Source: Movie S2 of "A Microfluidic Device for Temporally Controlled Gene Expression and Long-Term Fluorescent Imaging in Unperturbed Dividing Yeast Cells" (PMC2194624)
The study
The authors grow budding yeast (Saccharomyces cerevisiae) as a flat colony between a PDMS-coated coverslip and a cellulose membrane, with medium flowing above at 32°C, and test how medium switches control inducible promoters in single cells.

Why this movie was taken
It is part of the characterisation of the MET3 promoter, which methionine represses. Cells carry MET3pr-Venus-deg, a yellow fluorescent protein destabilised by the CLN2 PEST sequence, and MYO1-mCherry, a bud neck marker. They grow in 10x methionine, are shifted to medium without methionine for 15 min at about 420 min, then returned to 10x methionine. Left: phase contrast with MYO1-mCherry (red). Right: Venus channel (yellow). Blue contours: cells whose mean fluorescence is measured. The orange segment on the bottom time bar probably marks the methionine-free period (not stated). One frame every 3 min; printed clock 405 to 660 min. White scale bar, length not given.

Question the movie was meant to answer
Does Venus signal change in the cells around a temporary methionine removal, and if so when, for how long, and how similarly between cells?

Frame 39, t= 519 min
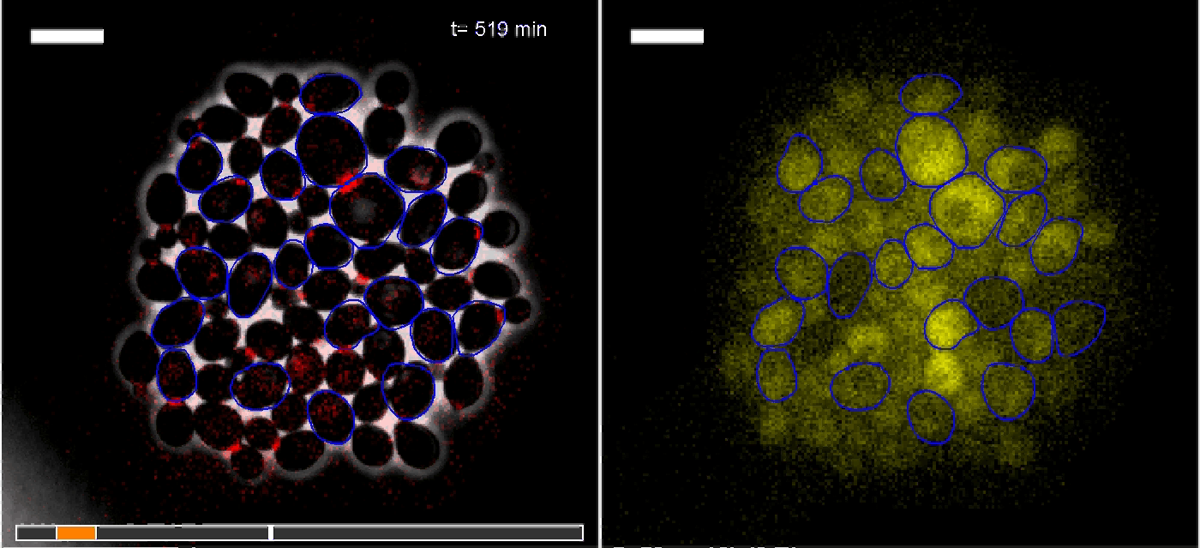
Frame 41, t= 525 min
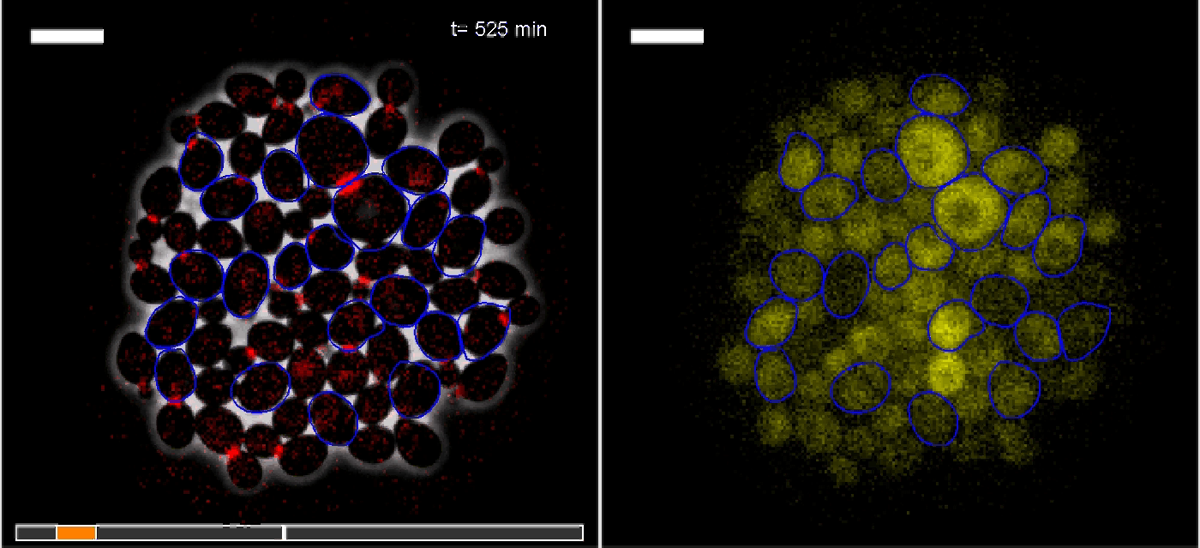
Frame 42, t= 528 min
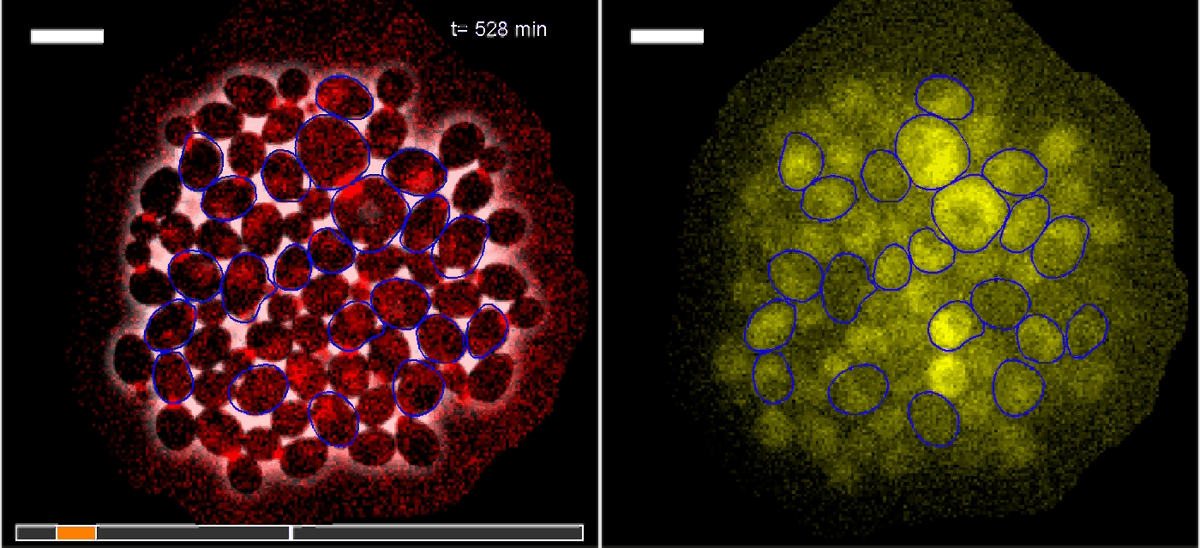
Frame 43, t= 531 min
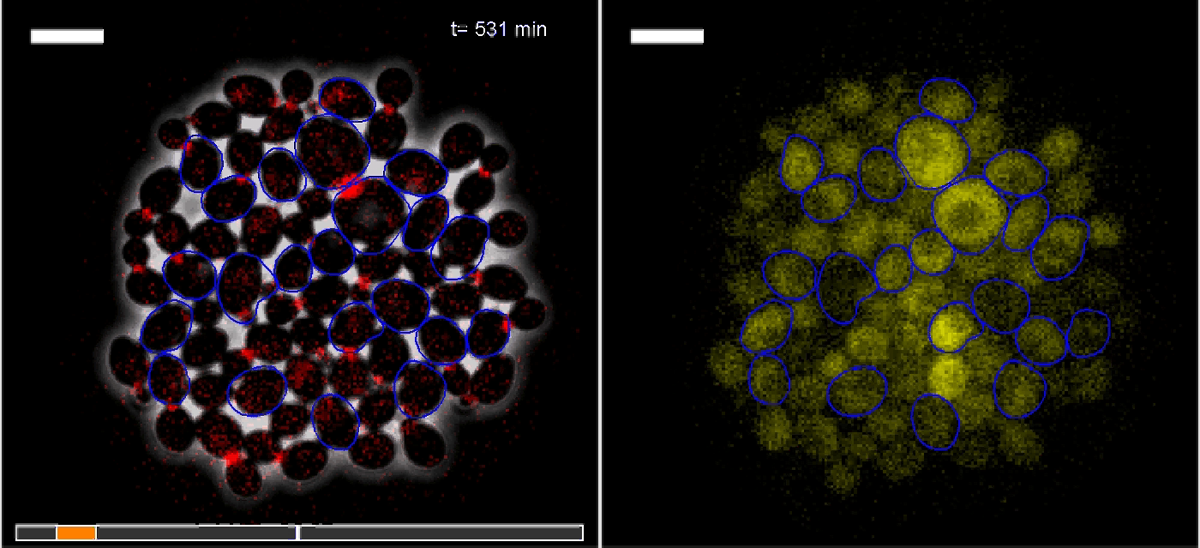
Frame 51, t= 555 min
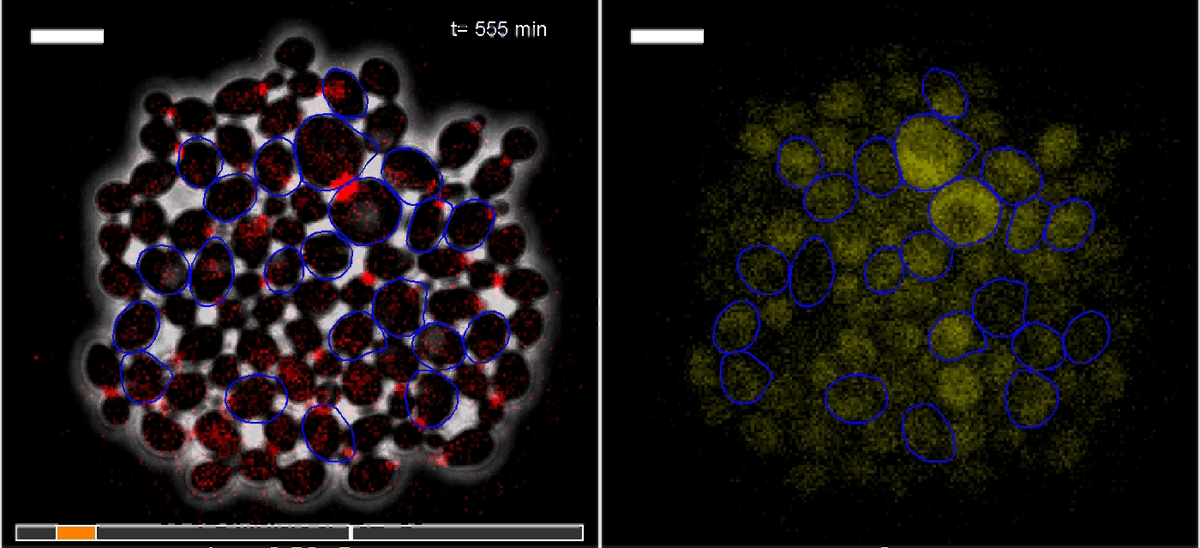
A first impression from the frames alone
Venus-deg is probably degraded more slowly in the arrested pair, beyond what growth dilution explains. Seen: apparent Venus halving takes about 50 min in the pair and about 30 min in ordinary cells, although the pair keeps growing. Inference: 1.5-fold diameter growth over about 250 min means a volume doubling time near 140 min if the cells are spherical. Removing that from 50 min, and an assumed cycle of about 90 min from 30 min, leaves protein half-lives near 80 and 45 min. Established: Cln2 is removed through its PEST region by phosphorylation and SCF-Grr1. Guess: a mitotically arrested or oversized cell may turn over this tag differently, so the reporter would not be equally unstable in every cell-cycle state. Residual synthesis in the pair and thicker optical paths are alternatives; constant thickness alone would scale intensity without changing the decay rate.

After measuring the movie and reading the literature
Oversized cell pair loses its reporter more slowly
Two connected, unusually large yeast cells lost a short-lived yellow reporter more slowly than their neighbours, but slower dilution by growth may explain much of the gap and slower destruction of the protein was not tested.

The decisive tests are missing: no translation block, no untagged Venus and no known cell-cycle arrest. The dilution tests that could be run disagree, so slower destruction can be neither claimed nor dismissed.

What is seen is simple. Two connected large cells stay yellow after their neighbours fade. Both cells (2 of 2) have longer apparent half-times than all 6 of 6 cleanly tracked ordinary cells: 52 and 45 min against a median of 38. The ratios, 1.4 and 1.2, are smaller than first read. Brightness is not the cause, since a brighter ordinary cell fades at 38 min. Clipping at the measured pixel noise lengthens apparent half-times in dim cells, so it would hide the gap rather than make it.

Mean fluorescence falls through destruction and dilution together. The pair do not bud and enlarge slowly (area doubling 184-224 min), while the colony doubles in 78-99 min. Integrated signal in the pair, compared with ordinary cells corrected for growth, leaves the smaller cell ordinary: it exceeds 1-4 of 6 depending on assumptions. The larger exceeds 1-4 of 6 if cells double in 78 min, but 6 of 6 if they double in 99 or 110 min, by 1.12-1.28-fold.

A second estimate goes against a pure-dilution account. Total Venus outside the pair, with no growth rate assumed, halves in 43-51 min against 62-72 min for the pair. This holds in direction for every offset tried, but its size depends on background and clipped dim cells, and sectors of the colony range from 35 to 82 min. Residual synthesis also remains open. "Mitotic arrest" and any change in PEST handling are inferences; only a persistent Myo1 patch is visible.

The raw result is already plotted. In Fig S4b the two largest cells lie at about 55 and 65 min, and their areas match this pair at one scale factor. The source reports no correlation with size or phase and says its half-time includes dilution. A later paper states that Venus-degron stability is not cell-cycle regulated, but cites this same paper as evidence, so it is not an independent test. Fig 3 adds no pulse-decay data for large cells, and no other movie repeats the experiment.

I put about 0.58 on reduced dilution with ordinary variation and background handling, and 0.27 on truly slower destruction in one or both cells. Nothing wider than this one pair is claimed.

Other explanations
1. Truly slower destruction of Venus-deg in one or both pair cells. For: test B; the larger cell exceeds 6 of 6 corrected cells at D = 99 and 110. Against: the smaller cell does not stand out; at D = 78 neither does; Fig S4b has an ordinary-sized cell at about 62 min. Cause (size, arrest, PEST handling) untested. Likelihood about 0.27.
2. Residual synthesis or late promoter shut-off. Cannot be excluded without a translation block. Against: onset delays of 16.1 and 17.5 min lie within 13-18 min in the others; pre-induction signal is not raised; windows 32-50 and 43-60 agree in the larger cell and roughly in the smaller. Likelihood about 0.08.
3. Offset or clipping as the main cause. Against: checks, where dim cells are biased longer at the measured noise. It still sets the uncertainty of test B. Likelihood about 0.07.
4. Thicker optical path: constant thickness does not change a decay rate (established); changing thickness is treated by integrated signal.
5. Photobleaching: called negligible by the paper.

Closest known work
Nearest: PMC2194624 (source, opened) plots apparent half-time against size and cycle phase and very probably includes this pair as the two largest cells; it does not separate dilution.
PMC2797597 (opened at passages), from the same first author: says Cln2 stability might be cell-cycle regulated but that earlier data show no cell-cycle regulation of Venus-degron stability. Its reference 22 for this is the source paper itself, so it is not independent evidence; in what I read, that evidence is Fig S4, which includes dilution.
Left as new: only a possible dilution-free residual in one pair, unproven.
PMC5221467 (opened at passages): Cln2 degradation by SCF-Grr1 and SCF-Cdc4; no PEST-reporter decay by cycle state in the passages read.
PMC6386581 (opened at passages): oversized yeast induce CLN2pr-GFP-PEST slowly; induction, not decay.
PMC7136757 (opened at passages): bulk yEGFP-PEST half-life under 30 min.
PMC5498663 and PMC11810107 (abstracts only): auxin-degron depletion differs between mothers and daughters; oversized mammalian cells raise proteasomal degradation, the opposite direction.

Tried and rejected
Greedy tracking mis-tracked several cells; a check keeps unbroken segments only (2 pair, 6 ordinary). In a check the fitted delay did not leave its start value; a check used an analytic model. The a check footprint failed (792-min doubling) and was replaced in a check. A check sums included the panel border; cropped in a check. Frames 28, 39, 42 and 55 were omitted. Sectors are not a clean null because cells cross boundaries. The first noise simulation used sd 11; repeated at the measured 21. An earlier wording, that the corrected gap largely closes, was narrowed because the larger cell exceeds 6 of 6 at D = 99 and 110.

